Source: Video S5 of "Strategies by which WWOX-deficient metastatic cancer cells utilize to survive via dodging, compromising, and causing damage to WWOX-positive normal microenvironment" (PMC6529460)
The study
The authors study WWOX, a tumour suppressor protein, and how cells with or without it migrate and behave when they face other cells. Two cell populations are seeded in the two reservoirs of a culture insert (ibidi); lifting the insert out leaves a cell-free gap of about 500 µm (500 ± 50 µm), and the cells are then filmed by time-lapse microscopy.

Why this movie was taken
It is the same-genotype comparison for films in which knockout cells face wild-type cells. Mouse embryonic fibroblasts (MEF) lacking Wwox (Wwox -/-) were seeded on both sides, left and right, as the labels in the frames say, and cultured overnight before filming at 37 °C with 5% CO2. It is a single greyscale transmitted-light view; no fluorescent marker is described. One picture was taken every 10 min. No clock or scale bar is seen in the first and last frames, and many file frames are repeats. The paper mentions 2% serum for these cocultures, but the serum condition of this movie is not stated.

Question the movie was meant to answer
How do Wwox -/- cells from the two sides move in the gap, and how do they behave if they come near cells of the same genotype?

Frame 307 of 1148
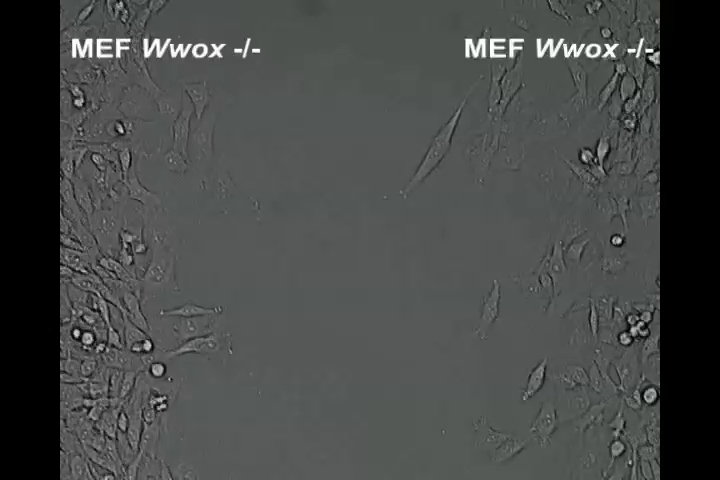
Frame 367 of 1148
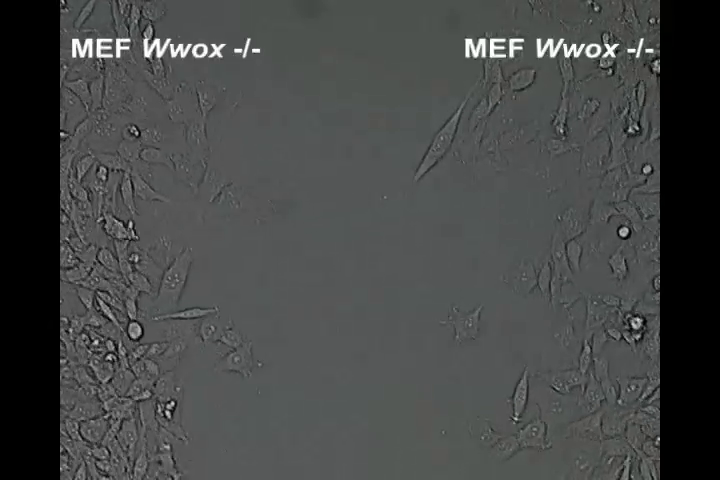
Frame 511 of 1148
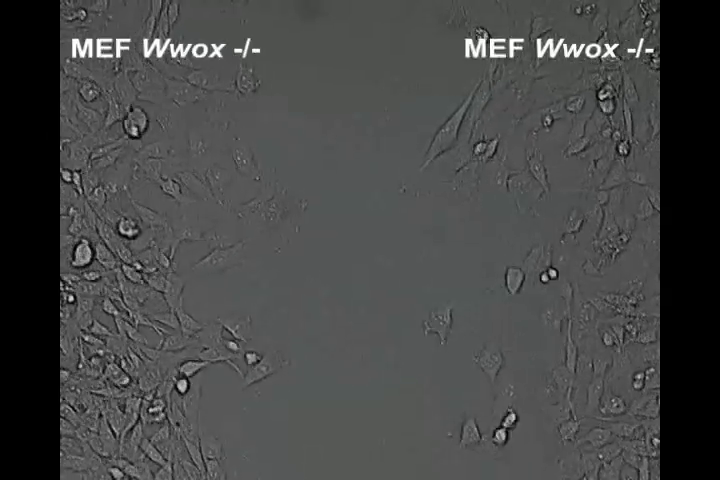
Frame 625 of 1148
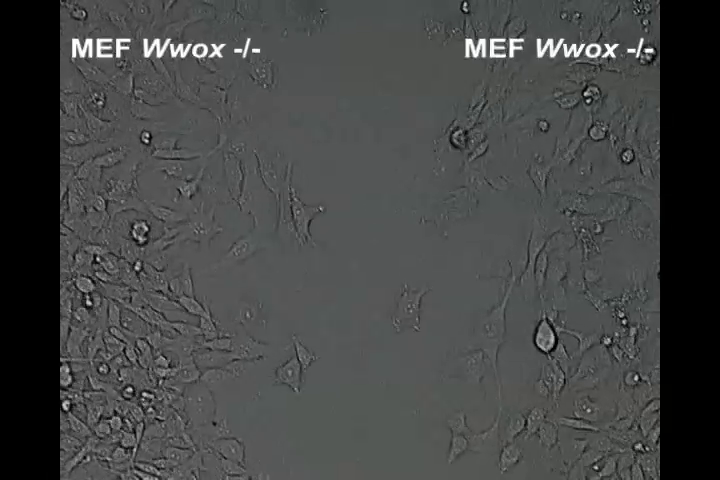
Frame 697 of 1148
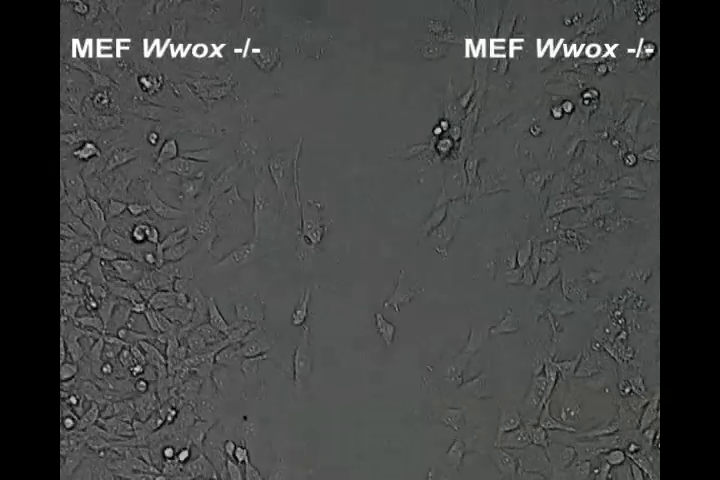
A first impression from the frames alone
Oversized cells cleave at once into several very unequal pieces, some apparently re-fusing. Seen: a very large ball with a chain of much smaller spheres at 425 becomes two flattening halves with a small sphere still rounded at 458. A second large left cell rounds at 511-523 and is several unequal bodies by 556; the notes report partial re-fusion. Known: multipolar mitosis with incomplete cytokinesis follows tetraploidy or extra centrosomes and gives aneuploid or multinucleate daughters. Inference: a polyploid subpopulation keeps cycling in these knockout MEFs. No wild-type control is in view, so a link to Wwox is untested, and late-passage MEFs often become polyploid anyway.

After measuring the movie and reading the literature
Giant fibroblasts splitting three ways, with or without Wwox
Some oversized mouse fibroblasts divide into three or four pieces and sometimes partly re-merge, but one of the two reported examples was really two neighbouring ordinary divisions, and normal (Wwox-carrying) cells in the same paper's films do the same thing.

What cannot be tested comes first. There is no DNA, centrosome or spindle marker, no Wwox restoration, and no passage-matched blind count. The cause of these divisions is therefore inferred.

The claim was that two oversized knockout fibroblasts each cleave at once into several unequal pieces, some re-fusing. One of the two holds.

The first is two cells. A small cell rounds alone at the lower end of a large flat cell and divides into two small spheres near frame 427, as the large cell rounds. The large cell then splits at 443 into two near-equal halves that spread side by side. The first reader had named this outcome as a refutation.

The second is real. One large cell, the largest of 177 rounded-cell events, rounds at 509-529, becomes lobed, and shows about four pieces at 549. Two appear to join, leaving one larger and two smaller bodies traceable for about five hours. Three more multi-piece cleavages occur in the film, including a clean three-way split (event 83) and a lobed cell that largely collapses back to one (event 25). That is about 4 in roughly 90 divisions. All four mothers were large, yet at least five equally large cells divided in two, so size alone does not decide.

The paper's own films supply an imperfect control. In S11, wild type facing wild type, nine events of three or more pieces were confirmed at higher zoom, and two end mainly as one large cell. A random sample gave 7 clear multi-piece splits in roughly 80 divisions. With the same area cut-off the knockout film gives about 4 in 64. The wild-type side of S1 adds two clear cases and one probable. Against this reading: some S1 knockout-side and mid-gap events could not be resolved or assigned and could raise the knockout count; the S11 left side was uncounted; scoring was not blind. So the event is not exclusive to knockout cells, but equal rates are not shown.

Best reading: multi-way division of enlarged fibroblasts, probably polyploid, with incomplete cleavage between some lobes, in both genotypes filmed here.

The figures that show this film (Fig. 3, Fig. S5) and the passages searched do not report it. The biology is in print: multipolar division of tetraploid MEFs and 3T3 cells, spontaneous genome doubling in MEFs by failed cytokinesis, and spontaneous tripolar mitosis with failed cytokinesis in MCF10A. Wwox-/- MEFs are known to be genomically unstable, but nothing here ties these divisions to Wwox. Interest is low.

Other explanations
1. Adjacent ordinary divisions mistaken for one: TRUE for event 1 (~97%); for event 2 against it, one mother is seen intact through 513-529 and splits in place (~5%).
2. Mitotic or apoptotic blebbing: fits some other events (137, perhaps 10). Against it for event 2: three bodies spread and are traceable for hours. Possible for the thin fragment of event 57 (~30%).
3. Cell fusion or entosis making the giant mothers: not seen in the stretches tracked; origin not followed back, so untested.
4. Wwox-specific mitotic defect: ~5%; 9 wild-type events in S11 and 2-3 in S1 speak against exclusivity. A modest change in rate cannot be excluded.
5. Duplicated or spliced frames, compression: duplicates identified and cannot create separate spreading bodies.

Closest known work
Nearest, opened: PMC3208627 (passages): live imaging of cytochalasin-induced tetraploid MEFs; multipolar mitosis 33% in p53-/- against 1% in p53+/+ and 15-18% in 3T3. Same: three-way split of enlarged MEFs. Differs: induced tetraploidy, nuclear marker, p53 rather than Wwox.
Opened: PMC13325660 (passages): spontaneous tripolar mitosis ~1-2% in MCF10A, with failed cytokinesis leaving polyploid progeny; nearest for the partial re-merging, but a human epithelial line.
Opened: PMC13147676 (passages): MEFs double their genomes spontaneously, over 80% by cytokinesis failure, binucleates near 30% by passage 5; a source of giants without knockout.
Opened: PMC3248137 (passages): tetraploid mouse fibroblasts divide multipolarly.
Opened: PMC10613160 (passages): late-passage Wwox-/- MEFs escape senescence with gamma-H2AX and bleomycin-induced micronuclei; no multipolar division in the passages returned.
Abstract only: PMC6721694, multipolar divisions after heat stress.
Left as new: only the unlabelled occurrence in these particular Wwox -/- and +/+ MEF films, with no new mechanism.

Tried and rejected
Event 1 as a multi-way split: rejected by picture-by-picture tracking. Automatic detection plus montage: also picks up flat cells and debris, so divisions were counted by eye. In S11 it returned large events only on the right, where contrast is not inverted, so the left population is uncounted. In S1, three-piece splits 398 (x477) and 443 (x422) lie toward the gap and cannot be assigned a genotype; fragmented-looking knockout-side events 245, 274 and 295 were not resolved, so no S1 knockout rate is given. They could raise the knockout count. S2 not scored: debris and poor contrast. S13 not scored: crowded, and only one side is wild-type MEF. S9 was not opened. A WWOX-mitosis search returned no WWOX paper, which does not prove there is none.

